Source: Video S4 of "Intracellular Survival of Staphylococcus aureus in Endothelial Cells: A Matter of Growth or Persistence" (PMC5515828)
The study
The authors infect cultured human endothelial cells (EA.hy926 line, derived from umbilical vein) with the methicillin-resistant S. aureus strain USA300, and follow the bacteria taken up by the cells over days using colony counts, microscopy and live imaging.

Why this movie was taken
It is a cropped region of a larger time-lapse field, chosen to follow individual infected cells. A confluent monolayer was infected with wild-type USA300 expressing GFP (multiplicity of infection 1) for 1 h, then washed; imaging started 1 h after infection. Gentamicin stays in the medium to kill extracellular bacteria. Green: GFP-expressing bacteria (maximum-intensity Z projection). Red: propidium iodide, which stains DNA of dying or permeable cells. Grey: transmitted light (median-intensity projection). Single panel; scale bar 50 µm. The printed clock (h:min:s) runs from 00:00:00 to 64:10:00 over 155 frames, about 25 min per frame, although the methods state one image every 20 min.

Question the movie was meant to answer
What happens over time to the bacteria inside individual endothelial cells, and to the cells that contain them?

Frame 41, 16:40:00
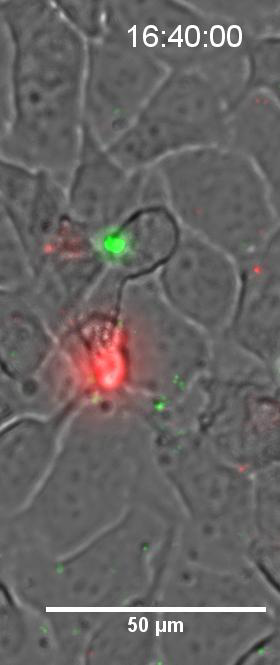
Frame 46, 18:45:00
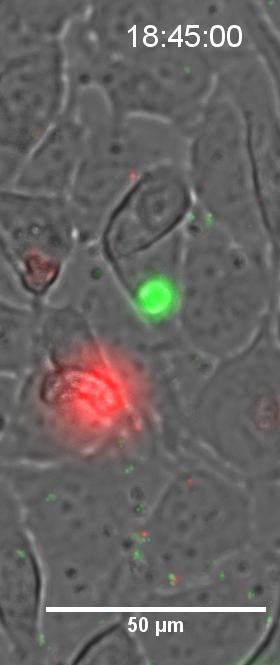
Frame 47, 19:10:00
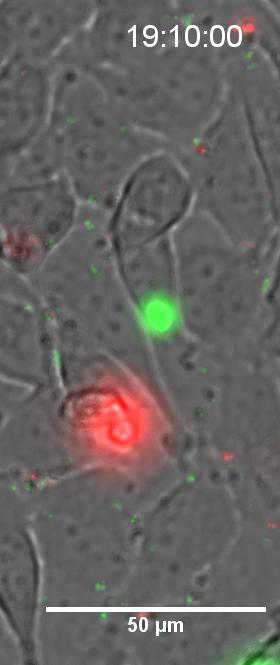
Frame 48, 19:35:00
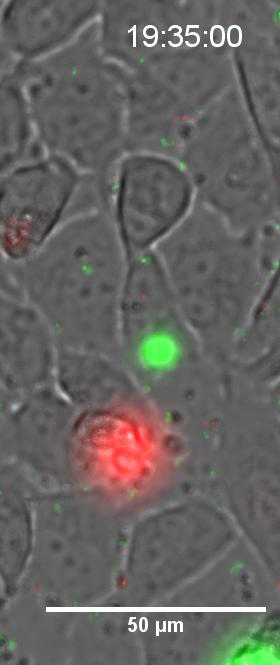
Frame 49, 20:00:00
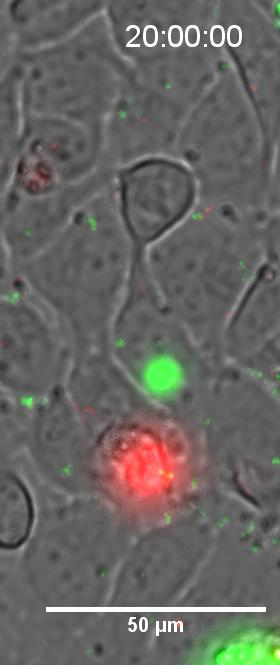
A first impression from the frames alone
One living host first lets its bacteria multiply, then reduces them almost to nothing. Seen: the cluster is dim and patchy near 12:30, becomes a bright sphere of about 8-9 µm by 18:45-20:00, stays on a plateau to about 25:00, then shrinks to a dim 3 by 4 µm cluster by 62:55. No propidium iodide enters its apparent host. Established: gentamicin enters host cells poorly but can accumulate slowly in vacuoles over long exposure. Inference: a host can regain control after a real growth phase, so a large colony does not commit the cell to lysis. Glare saturates the bright phase, and loss of GFP is not proof of death.

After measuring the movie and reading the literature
Host cell shrinks its bacterial colony after growth
In one followed cluster (1 of 1 tracked), Staphylococcus aureus inside a blood-vessel-lining cell first grew and then lost almost all its green signal over about 40 hours without visible death of its apparent host up to about 63 hours, which is what the authors made this clip to show; whether the host, the antibiotic or fading of the label caused the loss was not tested.

The claim that a host cell controls its bacteria needs tests this movie cannot give: viability, a lysosome marker, gentamicin removal and a GFP-independent stain. None could be run, so the cause stays untested. What can be checked is the course of one colony, 1 of 1 tracked.

That colony first loses signal over 12 h, then rises about 11-fold between 12:30 and 18:45 to a sphere of 8-9 µm. The rise is uneven, so focus and glare probably add to real growth. The signal then stays level to about 25:00, but almost half the pixels are near saturation. From frame 62 it fades with a half-life near 7 h and shrinks to about 4 µm by frame 106; after that the diameter hardly changes while the green continues to fall. Measured without subtracting red, the total fall is about 40-fold and a remnant is visible at 62:55. The reader's observation is confirmed.

No red nucleus is seen in the apparent host through 62:55, by eye only. An adjoining rounded cell then turns red as the object reaches the crop edge, so the final fate of the host is open. Cell outlines are ambiguous around 20-26 h, so a single host is likely but unproven.

Bleaching is unlikely because other colonies remain bright to 64 h. Shedding is small during the main drop, though satellites and passing debris raise the ring signal at other times. A bounded dark body stays at 23-30 µm2 in 16 of 17 sampled frames 64-128 while green falls about eightfold, then measures smaller and noisier. This speaks against reading the whole green loss as removal of bacteria.

Host killing and digestion is my preferred explanation at about 50%. Slow gentamicin entry and loss of GFP remain live rivals. HUVEC with lysostaphin also show replication followed by decline in LAMP-1-positive compartments, which supports host elimination in general, not in this cell.

The finding is the authors' own: the text, Figure 3C with the same colony and the video caption describe transient growth followed by control and partial elimination. Of the three colonies the authors chose for crops, only this one declined, and they state that lysis is the majority outcome, so it must not be generalised. No independent repeat exists here, because the delivered Video 5 is the wild-type field. Left as new are a curve and a tentative dark body in one cell; interest is low.

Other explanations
(a) Gentamicin, 50 µg/mL throughout, slowly enters and is the main killer: about 25%. For: present all 64 h; slow aminoglycoside entry is reviewed in PMC5732358. Against: the Video 2 colony in the same well kept growing to 44 h, though compartments could differ. Untested here.
(b) Bacteria persist but lose or quench GFP: about 15% as main cause. For: dark body 23-30 µm2 over frames 64-128 while green falls about 8-fold, and near-constant diameter after frame 106. Against: green diameter falls from 8.0 to about 5 µm between 25 and 32 h, although shrinking glare around a saturated object could contribute.
(c) Shedding or export: about 5%. For: satellites at frames 53-66, ring signal up to 9,481 at frame 55 and 12,022 at frame 106, with isolated values above 20,000 near 52 h in the plot, when debris from other cells passes. Against: ring signal is only about 1,200-2,200 in the printed frames 61-66, while the colony loses about 67,000.
(d) Bleaching, focus or display scaling: under 5% as main cause of the decline; other colonies stay bright, but those are different colonies and display values saturate.
(e) Change or division of host: not excluded. Outlines are ambiguous at frames 50-64. This would weaken 'one host', not the decline of the colony.

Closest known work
Nearest: the source paper PMC5515828 (passages and Figures 2-4 opened): same colony and same claim; only the frame-by-frame curve and the dark body are added here.
PMC7714425 (passages opened): S. aureus, including USA300-lineage isolates, in HUVEC with lysostaphin; replication in LAMP-1-positive compartments then decline, elimination inferred. Population data, not one followed colony.
PMC8043190 (passages opened): EA.hy926; wild-type bacteria that carry LC3 mostly also carry LAMP-1; elimination in (auto)phagolysosomes is one of several proposed fates.
PMC5732358 (passages opened): slow gentamicin entry affecting intracellular bacteria, Yersinia pestis in macrophages; supports the drug rival.
PMC9684519 and PMC12696020: search listing only, not opened.

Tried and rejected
Automatic full-field linking to count growth-then-decline cases: links jumped between objects, no count claimed. First crop track lost the colony at frames 53-65; bridged by hand. Near-zero end of the first GFP measure and the 2 h halving at frames 130-150: rejected because rising red is subtracted. Mutant control: the delivered Video 5 is the wild-type field. Corrected from my first draft: the rise is about 11-fold, not 'about 5-fold', and the ring signal does exceed 14,000 near 52 h.

